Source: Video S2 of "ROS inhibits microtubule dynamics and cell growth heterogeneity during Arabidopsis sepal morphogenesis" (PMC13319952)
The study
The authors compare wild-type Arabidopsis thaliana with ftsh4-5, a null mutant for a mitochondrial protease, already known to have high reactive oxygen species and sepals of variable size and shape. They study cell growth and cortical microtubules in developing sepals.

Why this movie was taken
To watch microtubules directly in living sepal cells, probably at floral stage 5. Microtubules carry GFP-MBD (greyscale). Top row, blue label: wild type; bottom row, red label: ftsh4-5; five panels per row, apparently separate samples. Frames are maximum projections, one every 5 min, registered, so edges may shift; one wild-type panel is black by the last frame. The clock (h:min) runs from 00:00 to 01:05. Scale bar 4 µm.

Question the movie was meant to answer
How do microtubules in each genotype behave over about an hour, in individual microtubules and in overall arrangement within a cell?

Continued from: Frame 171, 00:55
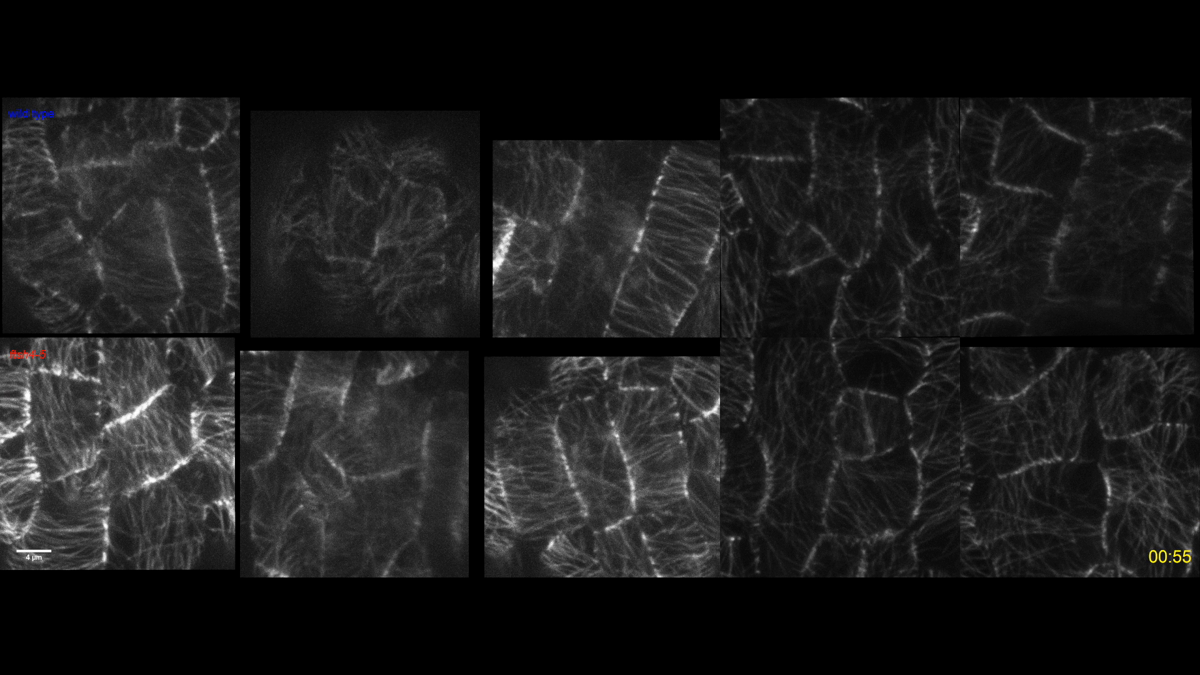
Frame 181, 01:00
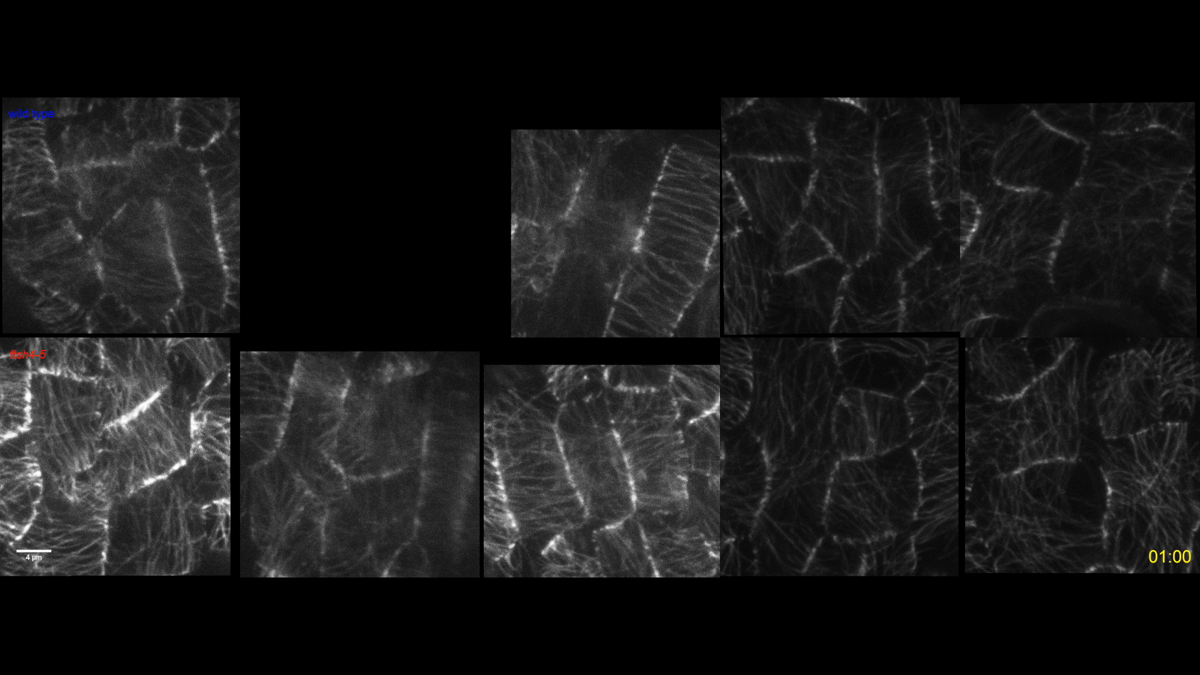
The sepal cells are still replacing microtubules while mostly keeping their array directions. In the ordered wild-type cell, bundles change spacing but stay transverse along most of the length and oblique at one end, with no crossing mesh spreading from it. The *ftsh4-5* arrays are just as persistent: transverse cells stay transverse beside neighbours with steep arrays. The broad mutant cell holds its new oblique direction, and steep microtubules fan more densely beneath one of its walls. That direction differs widely from the one it held for the first 20 min, and its microtubules have stayed equally sharp, so selective growth, bundling and loss probably turned the array; a different cortical depth is a weaker explanation.

The line in the small mutant cell remains, though fainter, as a permanent wall should.

One wild-type sample has no image here, and the sample with the probable new cross-wall repeats its 00:55 image. Neither tells us about microtubule loss or stability, and the cross-wall line's presence here is no fresh evidence that it lasts. The genotypes still do not clearly differ.

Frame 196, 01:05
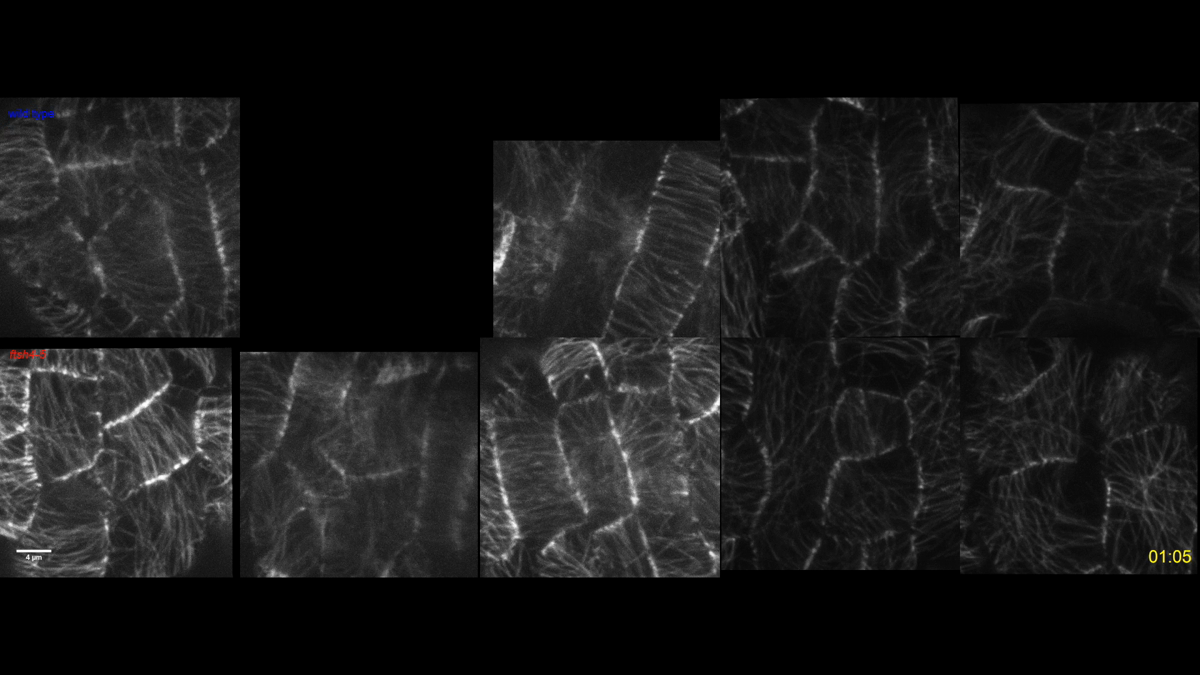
The ordered wild-type cell ends the hour still holding two array directions. Its upper microtubules remain transverse and nearly parallel, while those lower down run obliquely, with a few crossings. Spacing and branching differ from five minutes ago, so individual bundles are probably being replaced within a maintained pattern, and the oblique region has not taken over the cell. This favours local control of orientation, though its cause is not visible. The bright wild-type wall next to the meshed cell was mostly outside the earlier view, so it is not new microtubule accumulation. The line left by the younger division appears in a fresh image, about 8 µm long as before, which now does support a lasting cross-wall.

In *ftsh4-5*, cells with steep arrays still adjoin transverse ones, and the broad cell's array has become steeper and better aligned in its new direction. One cell shows microtubules radiating from a small central region, perhaps where several cross or branch. A wild-type cell showed a similar star at 00:45, so this is not peculiar to the mutant.

Over 65 min, both genotypes remodel microtubules in minutes while many arrays last much longer. No clear difference in stability emerges by eye; 5 min sampling and focal drift could hide a modest one.

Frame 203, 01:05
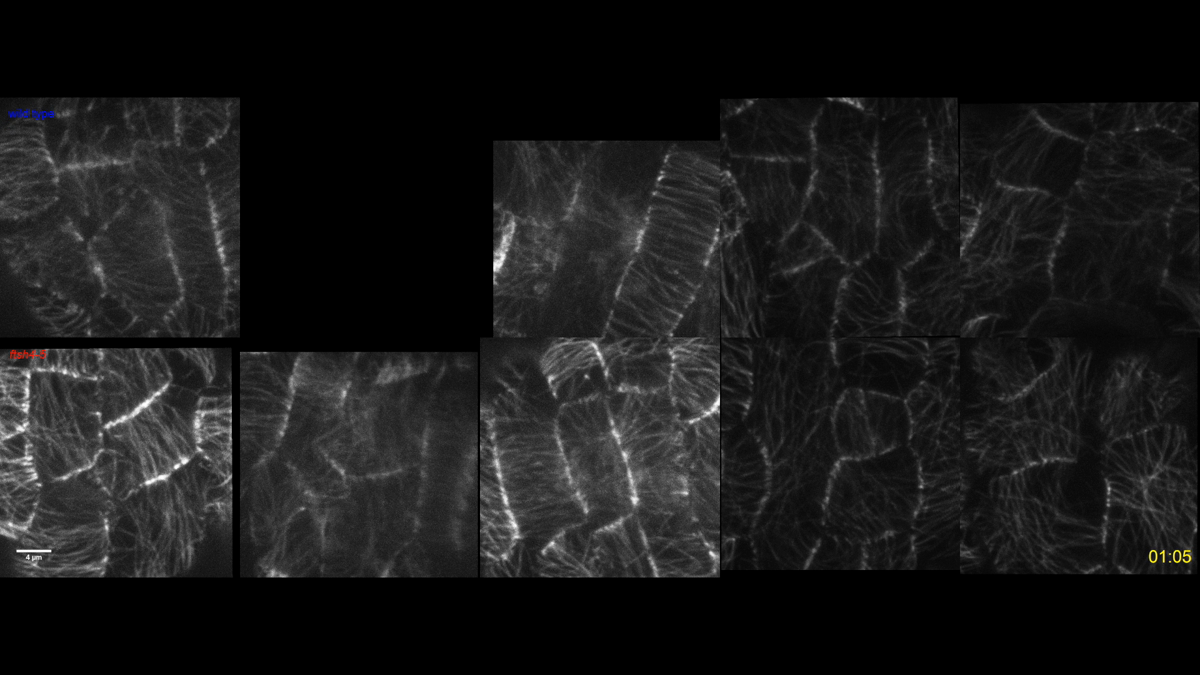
The sepal cells show no new behaviour because this is still the 01:05 time point, and every cortical array in both genotypes is unchanged. The stillness therefore says nothing about microtubule stability in wild type or *ftsh4-5*.

The held view does show one *ftsh4-5* cell with microtubules fanning into its cortex from a short stretch of a bright side wall, while an adjoining cell carries more parallel, oblique bundles. In other plant cells, new microtubules often branch from existing ones at roughly 40°, and some start at cell edges, so local nucleation could build such a fan. Microtubules bending over the cell edge and gathered together by the projection could look the same. A single time point cannot separate these, because it shows neither where microtubules began nor which way they grew. The fan is thus not evidence of a mutant defect, and the comparison still rests on the earlier changes.

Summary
Growing sepal epidermal cells use cortical microtubules to guide cellulose deposition, and they rebuild these arrays from short-lived polymers. Over 65 min, many individual bundles ceased to match between 5 min time points, while cell-level patterns often lasted. One wild-type cell stayed mainly transverse throughout beside a meshed neighbour, although one end became crossed by 00:45 and then obliquely parallel by 00:55. *ftsh4-5* cells likewise kept transverse arrays beside steep or fan-like ones, but two mutant cells lost and rebuilt their alignment.

Two wild-type cells also passed through cytokinesis. One probable anaphase spindle (00:00) became a phragmoplast (00:05), reached about 9 µm by 00:15, broke up at 00:35 and was a haze at 00:45, then two clouds at 00:50. A line of similar length, probably the new cross-wall lined by microtubules, appeared by 00:55 and remained at 01:05. The other phragmoplast shrank to one end by 00:15 and was gone by 00:20; a line on its plane lasted from 00:30 to 01:05. A third wild-type cell, cut off by the view, may have divided too: a bright body, then a mesh, then a band by 00:35. Dividing cells thus switch microtubules from division to cortex.

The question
The movie answers it partly. In both genotypes, individual microtubules probably turn over within minutes, whereas array orientation often outlasts them. The ordered wild-type cell shows this from 00:00 to 01:05, and transverse *ftsh4-5* cells show it just as well. Both genotypes also remodel locally (wild type 00:30–00:55; *ftsh4-5* 00:15–00:40 and 00:25–00:55). Successive images correlate similarly, averaging about 0.62 in wild type and 0.67 in *ftsh4-5*, with overlapping samples. That slight excess could come from side walls, brightness or focus, so I see no clear difference in stability. Five-minute sampling cannot measure growth, shrinkage or severing, and focal drift, five small samples per genotype, one sample lost late and one repeated image could hide a modest difference. Brighter mutant arrays may reflect reporter expression.

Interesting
1. One broad *ftsh4-5* cell seems to turn its array: oblique one way until about 00:20, no common direction at 00:30–00:40, then oblique to steep the other way by 00:55–01:05. Its microtubules stayed equally sharp, so I am moderately confident of reorientation. Full z-stacks every 30 s, with a plus-end marker, would test this and show whether it is commoner in mutants.

2. One wild-type cell keeps transverse and oblique regions together, and adjoining mutant cells differ at shared walls. Local stress or geometry could set direction within cells. I am confident of the pattern, not its cause. Ablating a neighbour or compressing the sepal, and repeating this in *katanin* mutants, would test it.

3. A tall *ftsh4-5* cell's lengthwise array became criss-crossed at 00:20 and was aligned again by 00:40, much as it began. Something, perhaps cell shape or stress, may restore the direction. I am moderately confident, from one cell. Counting such excursions in many lengthwise arrays of both genotypes would show whether they are a mutant trait.

